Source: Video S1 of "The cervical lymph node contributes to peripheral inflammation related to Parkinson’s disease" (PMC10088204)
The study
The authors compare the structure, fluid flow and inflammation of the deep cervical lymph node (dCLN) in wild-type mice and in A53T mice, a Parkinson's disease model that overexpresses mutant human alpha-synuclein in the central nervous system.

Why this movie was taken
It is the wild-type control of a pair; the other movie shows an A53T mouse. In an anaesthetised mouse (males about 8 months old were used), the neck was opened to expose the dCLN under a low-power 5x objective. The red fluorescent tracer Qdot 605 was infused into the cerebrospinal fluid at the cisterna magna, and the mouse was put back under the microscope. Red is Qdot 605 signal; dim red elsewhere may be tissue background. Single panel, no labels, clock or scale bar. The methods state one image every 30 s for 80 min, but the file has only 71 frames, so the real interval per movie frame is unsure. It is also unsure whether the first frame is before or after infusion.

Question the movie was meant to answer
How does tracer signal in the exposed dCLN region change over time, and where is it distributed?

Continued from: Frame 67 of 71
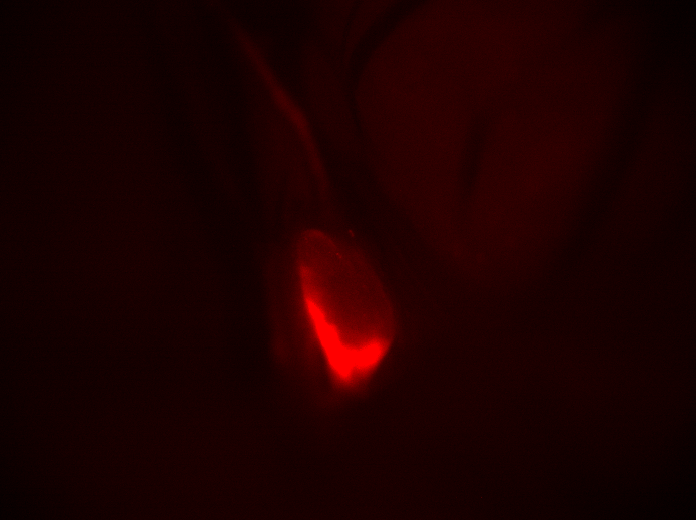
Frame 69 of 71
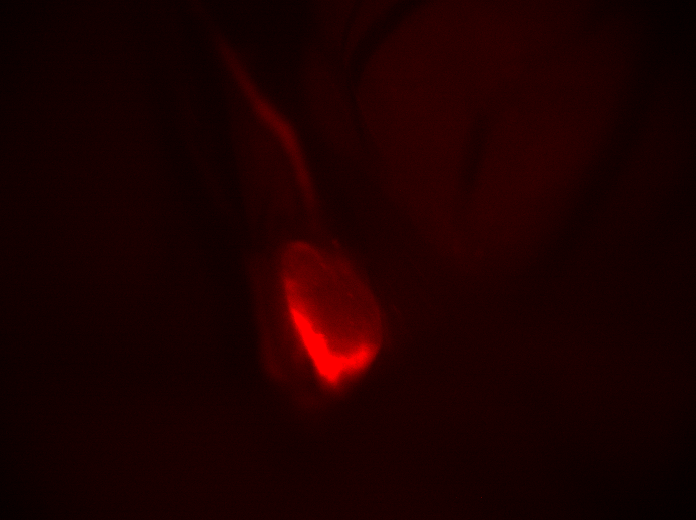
The node is probably being supplied with tracer again: its afferent vessel gains about four fifths in total signal over two steps, while the larger tissue dims slightly. The rise follows smaller gains in the two steps before, and the vessel also looks softer and wider, so sharper focus is a poor explanation. A late pulse of Qdot-bearing lymph is now the better reading. No front is seen advancing and the entry junction does not fill distinctly, so tracer uncovered as the whole node slides away from the larger tissue may still contribute.

In the lower-pole deposit, the arm facing the larger tissue holds for one step and then thins, losing some saturation, while the opposite arm keeps its jagged inner edge. The fine specks at the upper margin soften and the loop beside the node reappears, so tilt or a change in focal depth explains this better than sudden washout. The slight brightening of the node's interior fits new tracer in overlying or underlying sinuses, or blurred sinus light; it does not establish Qdot entry into cortex. No efferent vessel fills.

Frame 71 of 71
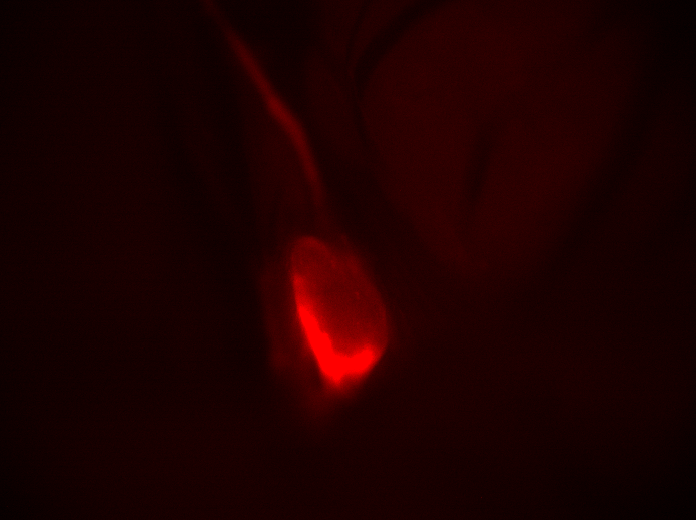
The node ends the recording with its old store of tracer intact and a second, weaker delivery under way. The afferent vessel gains again, most of all in the stretch farthest from the node, as expected if tracer is coming from upstream, and reaches roughly half of its brightness during the first bolus. The node now responds: the upper rim, inlet side and interior brighten together by about a fifth, while the larger tissue gains only a few per cent. The brightening continues in the last frame although specks in the node soften, so sharper focus does not explain it. Lymph from the brain may arrive in waves, or movement or a further infusion may have sent more; the recording does not say which.

The lower-pole arm facing the larger tissue regains a broad saturated band and keeps it, through better position, added Qdots or both. The opposite arm keeps its irregular inner edge, as expected if sinus macrophages or slow-draining sinuses hold the tracer in place. The cortex stays comparatively dim; its rise may be sinus light from above or below. The glow below the pole is diffuse, so efferent export was never established.

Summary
The deep cervical lymph node receives cerebrospinal fluid through afferent lymphatics, carries it around its cortex in sinuses and filters particles from it. Times are frame numbers, because the real interval is unsure. The node holds little or no detectable Qdot until frame 6, when a probable afferent vessel fills abruptly. By frame 7, tracer outlines the node's margin while the centre lags, as expected for subcapsular sinus flow. From frames 8 to 14, the lower pole, far from the inlet, becomes a saturated deposit. The vessel fades from about frame 14 and is near background by frame 43. The deposit persists, but the whole node dims slowly: its bright area shrinks by about a third between frames 25 and 54. This fits capture by sinus macrophages or slow-draining sinuses, with slow rinsing of the rest. Sudden dimming at frames 55 and 64 largely reverses as the tissue shifts, so the node did not empty. From frames 65 to 71 the vessel brightens step by step to about half its first peak, and by frame 71 the node brightens too: probably a second delivery.

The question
The movie answers this partly. Where tracer goes is clear: it enters along one visible vessel, spreads around the node's margin (frames 6–7), and concentrates at the lower pole and along the margin opposite the larger tissue (frames 11–71), while the upper-central region stays comparatively dim. The neighbouring larger tissue shows no matching rise. Over time, signal appears abruptly, builds mostly until about frame 14 with a small further gain to frame 25, declines slowly until frame 54, and begins to rise again at the end. Transit time, true peak and exact clearance rate remain unknown: infusion time and interval are unsure, the deposit saturates, and abrupt movement at frames 55 and 64 changes its apparent brightness. One animal alone cannot show how A53T mice differ.

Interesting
First, the node retains tracer unevenly: the lower pole stays bright while the inlet sinus clears (frames 16–52). Mouse nodes have cortex on the afferent side and medulla on the efferent side, and in skin-draining nodes CD169+ F4/80+ macrophages at the border of the medullary sinus capture most tracer (PMC9251010). The same may trap Qdots here. I am confident of the pattern, but not the mechanism. Sectioning the node and staining for CD169, F4/80 and LYVE-1, with and without macrophage depletion, would test it.

Second, the afferent vessel fades, then refills. Its signal summed across its width roughly triples from frame 65 to 71 while the larger tissue stays nearly steady, so position or focus alone is unlikely. I am fairly confident of a second delivery, but not of its cause: CSF drainage may come in waves, or movement or handling may have pushed tracer along. Faster, motion-corrected imaging of the vessel with a second reference dye, in undisturbed mice, would distinguish these.

Third, no efferent vessel visibly fills. The node may filter out nearly all particles, or its outlet may lie deeper; the slow dimming suggests that some leave unseen. My confidence in complete filtration is low. Co-infusing a small soluble tracer and measuring both tracers in downstream lymph and blood would test this.

